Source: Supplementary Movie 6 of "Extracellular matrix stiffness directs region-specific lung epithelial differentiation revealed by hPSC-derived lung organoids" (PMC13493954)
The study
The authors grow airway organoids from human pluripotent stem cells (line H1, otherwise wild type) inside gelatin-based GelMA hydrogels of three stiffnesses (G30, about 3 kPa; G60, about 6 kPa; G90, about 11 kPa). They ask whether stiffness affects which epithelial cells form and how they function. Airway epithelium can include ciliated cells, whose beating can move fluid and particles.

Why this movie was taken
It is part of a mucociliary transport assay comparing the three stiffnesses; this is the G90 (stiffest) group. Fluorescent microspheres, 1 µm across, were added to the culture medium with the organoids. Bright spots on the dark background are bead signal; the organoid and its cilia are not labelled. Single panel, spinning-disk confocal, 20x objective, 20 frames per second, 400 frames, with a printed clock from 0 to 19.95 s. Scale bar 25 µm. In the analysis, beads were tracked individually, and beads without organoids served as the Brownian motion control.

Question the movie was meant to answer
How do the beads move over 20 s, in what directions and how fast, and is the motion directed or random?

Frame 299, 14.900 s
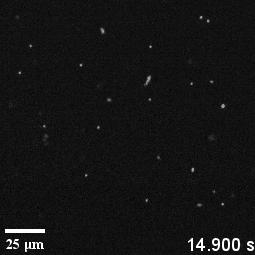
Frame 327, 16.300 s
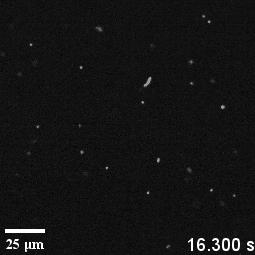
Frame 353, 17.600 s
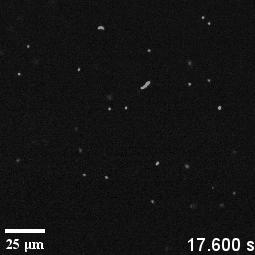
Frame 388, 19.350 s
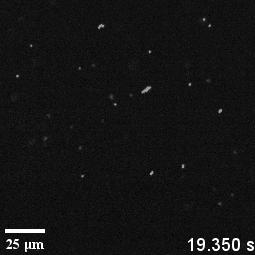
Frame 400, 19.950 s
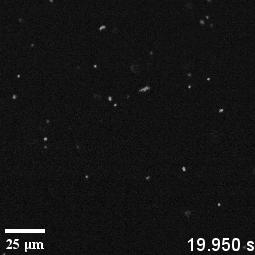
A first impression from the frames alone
Neighbouring beads step together within one 50 ms frame while a distant bead steps the other way, so the beads may record the phase or stroke direction of hidden cilia. Seen: between 17.60 and 17.65 s the bead entering the stream jumps back up and right by about 3.5 µm, roughly 70 µm/s. The bead about 10 µm to its left shifts about 2 µm the same way. A lower-left bead moves about 3 µm left, and the lower-central bead hardly moves. Positions were read by eye from the contact sheets, so errors are about 0.5 µm. Known: thermal motion of a 1 µm bead over 50 ms is only about 0.2 µm per axis, and cilia reverse direction in every cycle. Inference: the first two beads feel one local patch in the same phase, while the lower-left bead feels a patch with another stroke axis or phase. The jump exceeds the ±1.2 µm given as the upper limit in the notes. Bead tracks could therefore map coordination between unlabelled ciliated cells, not only transport speed. This is one frame pair, so chance pairing is possible.

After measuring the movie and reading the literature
Drifting beads shake at the hidden cilia's rhythm
Tiny beads beside a lung organoid not only drift but also shake 9 to 10 times a second, and in this one movie 17 of 25 bead pairs closer than 25 µm shook in step while most distant pairs did not, which suggests several local groups of unseen cilia beating out of step with one another.

What speaks against the finding comes first. The two neighbouring beads that the first reader singled out do not prove shared phase: over their 60 common frames, p = 0.11. Among the ten strongest shakers, only 3 of 7 close pairs move in step more than by chance. No movie shows cilia and beads together, so the cause is inferred.

The step itself is real. Between frames 353 and 354 the stream bead moved 3.2 µm, its neighbour 2.2 µm the same way, and a bead 44 µm below moved 3.2 µm, mostly leftward. All three zigzag for many frames around that moment, so no swap explains it. Of 36 long tracks, 29 carry a beat-band peak, mostly at 9.2-9.8 Hz. The twelve strongest shakers travel 13-34 µm/s from frame to frame but progress only 1.4-3.6 µm/s over a second. Beads shake near 9.4 Hz in G60 (17 of 82 tracks) and at 6-7 Hz in G30 (3 of 29), each in a limited region. Cilia driving the fluid back and forth would do this.

Across the movie, phase is shared locally. Compared with their own time-shifted tracks, 17 of 25 pairs below 25 µm stand out, 20 of 36 at 25-40 µm, 17 of 54 at 40-60 µm and 12 of 175 beyond, where chance gives about 11%. Removing motion common to all beads weakens this (14 of 25) without abolishing it. Two outer groups, chosen after looking, differ cleanly: 6 of 6 beads at 9.20-9.33 Hz and 5 of 5 at 9.85-9.88 Hz, uncorrelated with each other. One shaking stage or one rocking organoid would not give two rhythms, though rocking may contribute: the G90 bright-field cell appears to move at its beat frequency. G60 supports phase sharing only weakly (5 of 14), and G30 cannot test it.

I accept local, beat-driven fluid motion from at least two unlocked sources in this movie. I do not accept a map of cell-to-cell coordination. One patch moves many beads, and at 20 frames per second 9.4 Hz could be 10.6 Hz.

The source paper reports bright-field beat frequency and net bead speed, with no bead oscillation in what I read. Oscillatory flow over cilia is modelled in PMC5510810, frequency patches are imaged in PMC9940908, and beads reveal flow domains in PMC11870595. What remains new is reading beat domains from ordinary organoid transport beads. Beads and cilia filmed together at 100 frames per second or more, in several organoids, would decide it.

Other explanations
1. Stage or camera vibration: about 2% as main cause. For: subtracting the median motion of all beads lowers short-range |r| from 0.67 to 0.39, so part of the agreement is shared widely. Against: 14/25 pairs survive; amplitude varies about fivefold; axes and frequencies differ by region; G30 lacks the 9 Hz line.
2. Bead swap, tracking error or repeated frame: under 2%; sustained zigzag, 10 µm spacing, no odd frames.
3. Brownian chance: under 2% for the oscillation. For the single named pair, chance agreement is NOT excluded (p = 0.11).
4. The whole released organoid rocks at beat frequency and drags fluid: about 15% as main cause, and possible as a contributor. For: Movie 3 (G90 bright field) shows a registration shift peaking at 7.53 Hz, like its cilia tiles, though cilia in view may bias it; wide shared motion in the G90 beads. Against: one rigid body would give one frequency, but two groups differ (6/6 and 5/5 beads).
5. Some strong beads stuck to cilia or mucus strands: open for the largest swings (26, 147); both still drift 1.5-2.8 µm/s. It could explain why strong beads share phase least.

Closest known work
Nearest in physics: PMC5510810 (opened, passages), model of beads over human nasal cilia. Same: first-order oscillatory flow at beat frequency plus a smaller steady flow. Differs: predicts the oscillation vanishes beyond a fraction of a 10-20 µm metachronal wavelength over a continuous edge; here beads shake together at 25-40 µm spacing (20/36 pairs). Distance to the cilia is unknown here, so this is not a contradiction.
Nearest in biology: PMC9940908 (opened, passages), zebrafish nose: beat-frequency patches and local-only synchrony, imaged directly in cilia by spectral coherence.
PMC11870595 (opened, passages): mouse ventricle, domains of coordinated cilia seen through bead microflows, by net path and not beat phase.
PMC5510807 (opened, passages): companion experiment; steady bead speed, with phase taken from cilia.
PMC4518617 (opened, whole abstract): bead speed against distance to nasal cilia.
Not opened, search openings only: PMC7242329 (human bronchial beat organisation), PMC7423358 (flow of one isolated cilium).
Left as new: reading beat-band phase and frequency domains from free beads in an ordinary organoid transport movie, in one movie.

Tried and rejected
The named pair as proof: not significant. Phase sharing in the strongest beads: 3/7 and 1/6 pairs only. Repeat of phase sharing in G60: weak by correlation (5/14), stronger by axis-free coherence at amplitude of at least 0.4 µm (3 of 3 below 12 µm, 4 of 5 at 12-25 µm, but 1 of 8 at 25-40 µm). Full-track 8.18 Hz peak of bead 131 as a separate oscillator: dropped, not stable in 5 s windows. Travelling phase gradient: none in upper right, lower right noisy. Stage vibration and swap: rejected. Not possible with these files: frequency above 10 Hz (alias), simultaneous cilia imaging, ciliary arrest, bead-only control, replicate G90 fields. Searches 16-18, 23, 24, 30, 31, 36, 39 found no paper mapping beat phase from free beads around an organoid; they match open titles and abstracts only.

